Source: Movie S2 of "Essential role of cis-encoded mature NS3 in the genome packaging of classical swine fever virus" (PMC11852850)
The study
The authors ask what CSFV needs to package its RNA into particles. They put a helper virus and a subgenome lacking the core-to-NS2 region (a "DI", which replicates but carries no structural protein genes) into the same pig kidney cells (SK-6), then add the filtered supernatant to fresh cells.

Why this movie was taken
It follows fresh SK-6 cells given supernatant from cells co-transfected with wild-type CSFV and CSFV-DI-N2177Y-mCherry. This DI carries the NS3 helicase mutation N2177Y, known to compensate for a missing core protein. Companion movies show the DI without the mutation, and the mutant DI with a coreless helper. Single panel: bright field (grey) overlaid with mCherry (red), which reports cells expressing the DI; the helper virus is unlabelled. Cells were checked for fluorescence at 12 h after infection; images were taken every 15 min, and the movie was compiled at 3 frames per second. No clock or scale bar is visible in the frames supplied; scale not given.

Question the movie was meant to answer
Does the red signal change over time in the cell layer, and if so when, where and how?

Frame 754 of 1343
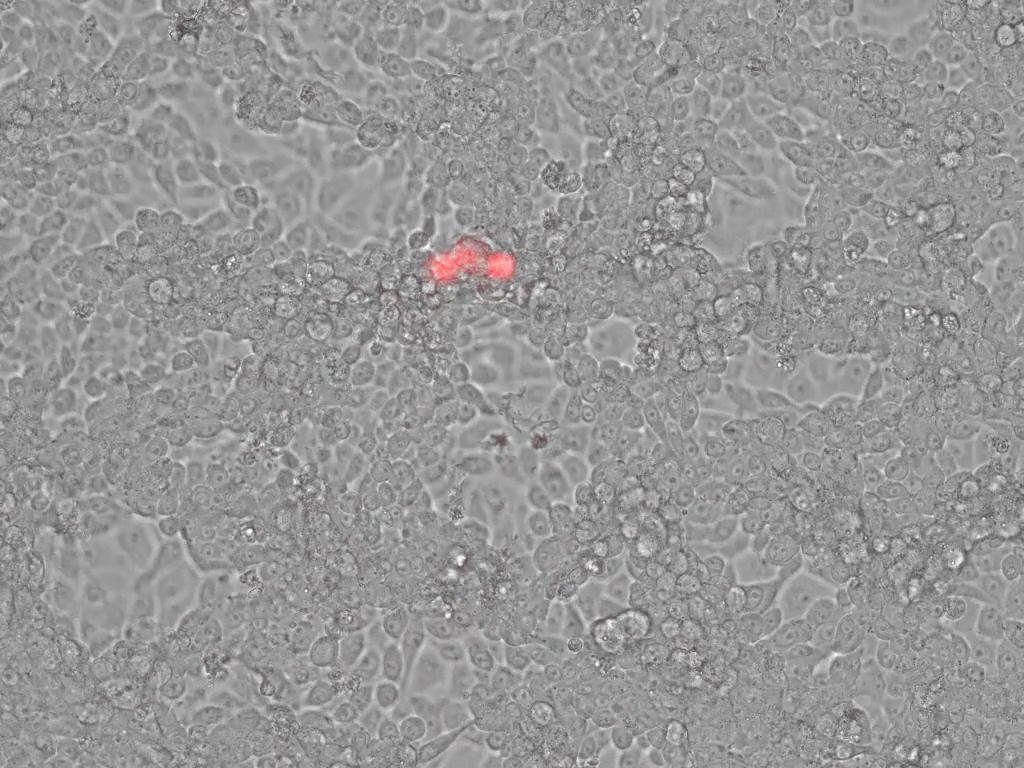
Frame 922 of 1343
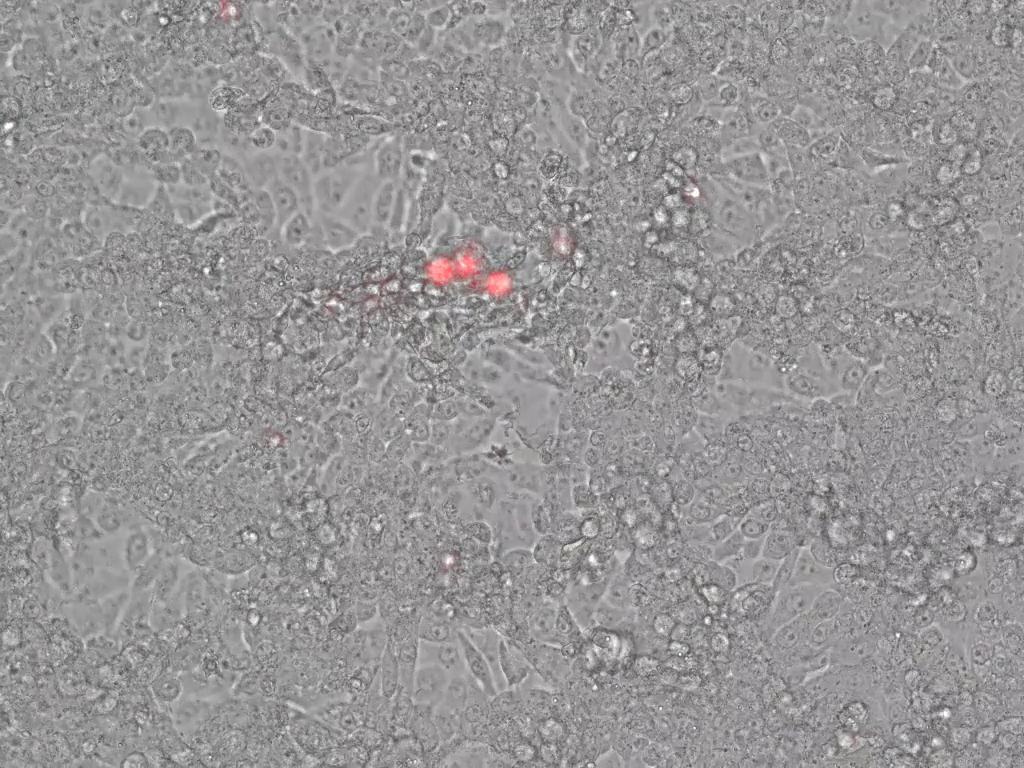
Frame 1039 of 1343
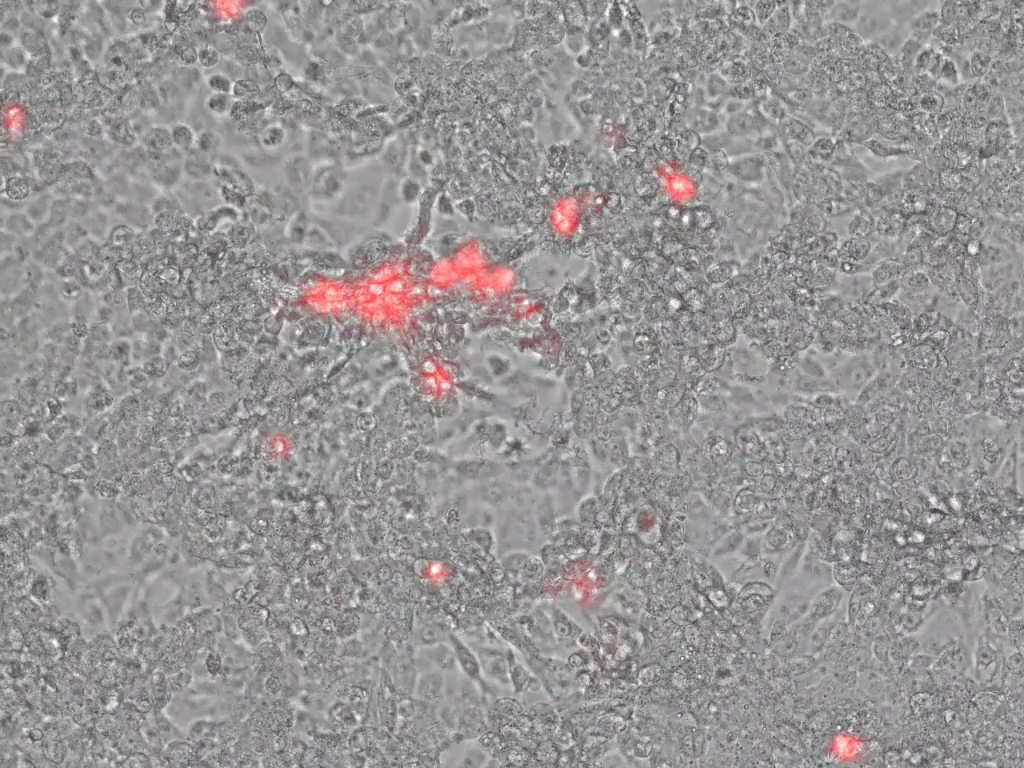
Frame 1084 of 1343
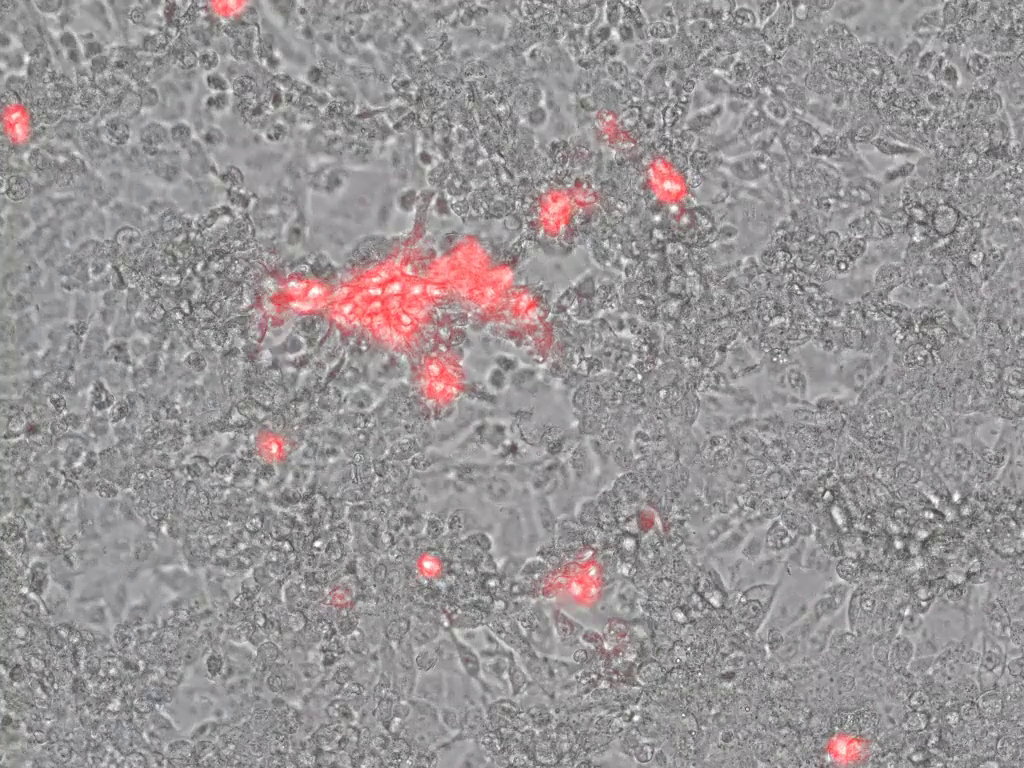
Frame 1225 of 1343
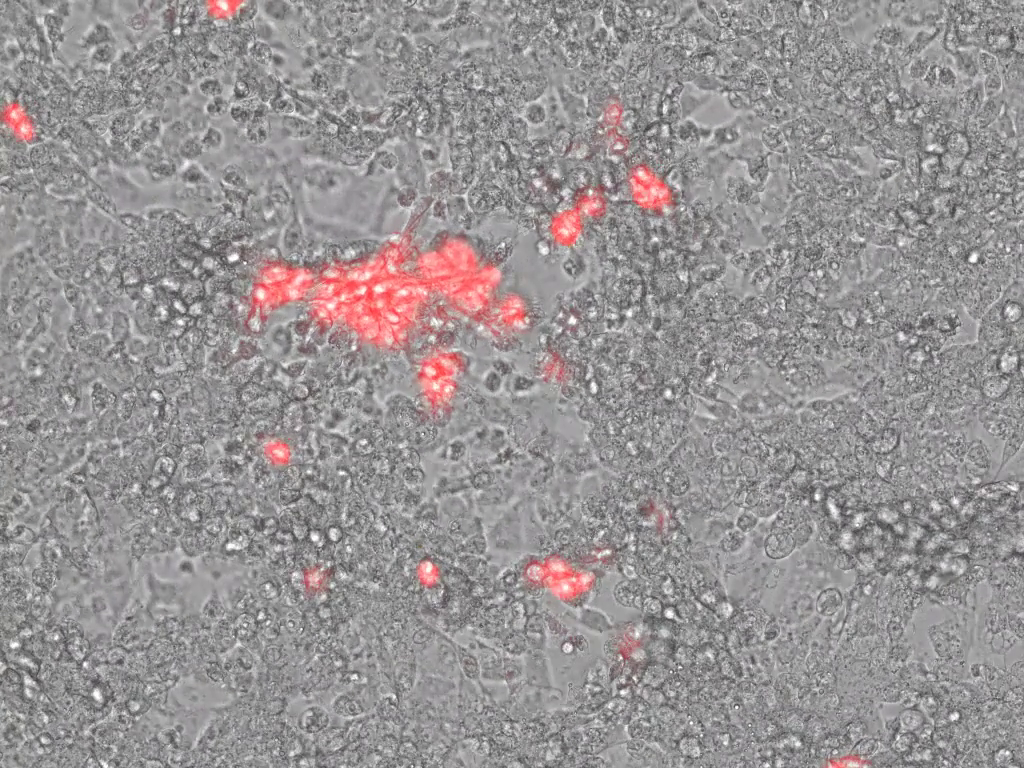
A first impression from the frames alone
DI expression switches on at many separated sites almost together after a two-day lag. Seen: mCherry stays in two, then three cells until about frame 882. It then appears faintly at several distant sites and beside the trio by frames 920-958, and all brighten strongly by 1035-1073. Distant cells are not later than the trio's neighbours. Inference: this does not fit infection creeping outward from one focus. A pulse of helper-packaged DI particles in the medium, delayed replication from the original inoculum, or a culture-wide change (crowding, stress, fading innate defence) that releases silent DI replication could each explain it. The last would mean DI RNA can sit below detection for about two days, which the background does not describe.

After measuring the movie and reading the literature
Distant virus foci light up nearly together
In one movie, after about two quiet days, 11 separate spots and a band beside the first red cells all turn red within about ten hours, with far spots no later on average than near ones; how the defective swine fever virus RNA reached them was not tested.

What cannot be decided comes first. The movie has no helper label, no medium titration and no block of free virus, so it cannot show how the subgenome reached the cells that turn red.

The subgenome in this movie replicates but needs a helper's proteins to leave a cell. Two, soon three, founder cells are red from the start, and little else follows for almost two days. Then 11 separate foci and a band beside the founders appear. After repeated frames are removed the movie spans 73 h; counted from the 12 h check, onsets run from 56.5 to 66.8 h, and 12 of 12 sites reach half-signal between 65.5 and 69.2 h. Distance does not order the 11 foci (rho 0.12 and -0.09). Six of 11 reach half before the band, two tie, three follow. All 11 light up in place, with no labelled cell seen moving in; three touch the field edge.

Some measurements weaken this. The band's brightest point is faintly red at about 57 h, as early as almost any distant site. Grid onset has a weak distance trend. The overlay clips faint red and saturates bright red, and a small shared gain component remains possible. 'Almost together' fits the rise better than the onset.

The likeliest explanation is ordinary: packaged DI particles in the medium seed scattered cells while local spread builds the band. Helper exceeded DI in the supernatant, and no viscous overlay is mentioned. Homologous superinfection exclusion in the same cells may explain why foci stay few, but also makes late entry harder. Silent DI RNA released later is possible and less likely.

The companions agree only in part. S3 has a fast rise led by its centre; 4 of 4 other regions follow it. S1 has no two-day silence. Neither is a negative control.

The paper already reports the delay and plaques after about 57 h, with progeny plaques from 80 h. Figures 3 and 4 show the same infection without a time course. What remains is a small correction: separate foci begin with the neighbouring ones, and none of those found starts after 80 h on the inferred clock. Delayed, patchy spread with defective particles is known for VSV (PMC4984635). Neutralising anti-E2 added after inoculation, with medium titres and RNA FISH before onset, would separate the two readings.

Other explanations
1. Silent DI from the inoculum, released by a culture-wide change or late helper arrival: about 15%. For: half-times within SD 1.1 h and a shared stop; clipping hides weak expression; late entry should be blocked by exclusion. Against: founders bright by about 12 h; onsets spread over 10 h; in S1 cells appear one by one. No direct test.

2. Helper spread as the gate on DI passage: about 10% alone; may contribute. For: authors suggest it for S3. Against in S2: helper is wild type and in excess in the inoculum.

3. Local spread from the trio plus unseen foci outside the field, without particles crossing the medium: about 8%. For: early faint band; 3 of 11 foci at the edge. Against: 8 of 11 interior and separate.

4. Gain, focus or display change as main cause: about 4%. For: similar rises from 991 to 1057, increment correlation 0.32. Against: divergence from 928 to 973, founder size steady to 1045.

5. Autofluorescence of dying cells: about 3%. For: several foci begin at bright refractile cells. Against: most reach near-founder brightness.

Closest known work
Nearest: PMC4984635 (passages read): VSV with DIPs, time-lapse; delayed, patchy spread, and possible new patches distant from the first coinfected cell. Left as new: a pestivirus, with the reporter on the defective genome, and an onset-distance count of 11 foci in one field.

PMC11852850 (source, passages read): same movie; the delay is reported, the distance comparison is not.

PMC5600374 (passages read): dual-reporter VSV and DIP co-transmission, delayed spread; much faster, plaques from single cells.

PMC8310069 (passages read): cytopathogenic mCherry CSFV in SK-6; carboxymethyl cellulose used to prevent long-distance spread. Not a DI; no onset map in passages read.

PMC11680174 (passages read): homologous exclusion above 99% in SK-6; bears on the mechanism, no live spread.

PMC5671993 (passages read): HSV-1 onset varies by more than 3 h even in a common-start infection, so spread of this size is ordinary.

PMC6287115 (abstract only): trans-packaged HCV deletion genomes.

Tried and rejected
Repeated frames removed before timing. Stage shift only at frames 7-16. Labelled cells drifting in: 0 of 11 foci. Gain change: rejected as main cause, small component open. Founders brightening with the rest: a top-edge profile suggested it, but crops show a dim attached cell turning red. New late focus at (492,609): an old one that moved. Outward wave: no useful distance order, though the band's faint start is early. Searches found no pestivirus DI onset-distance study in open papers, by title and abstract only.

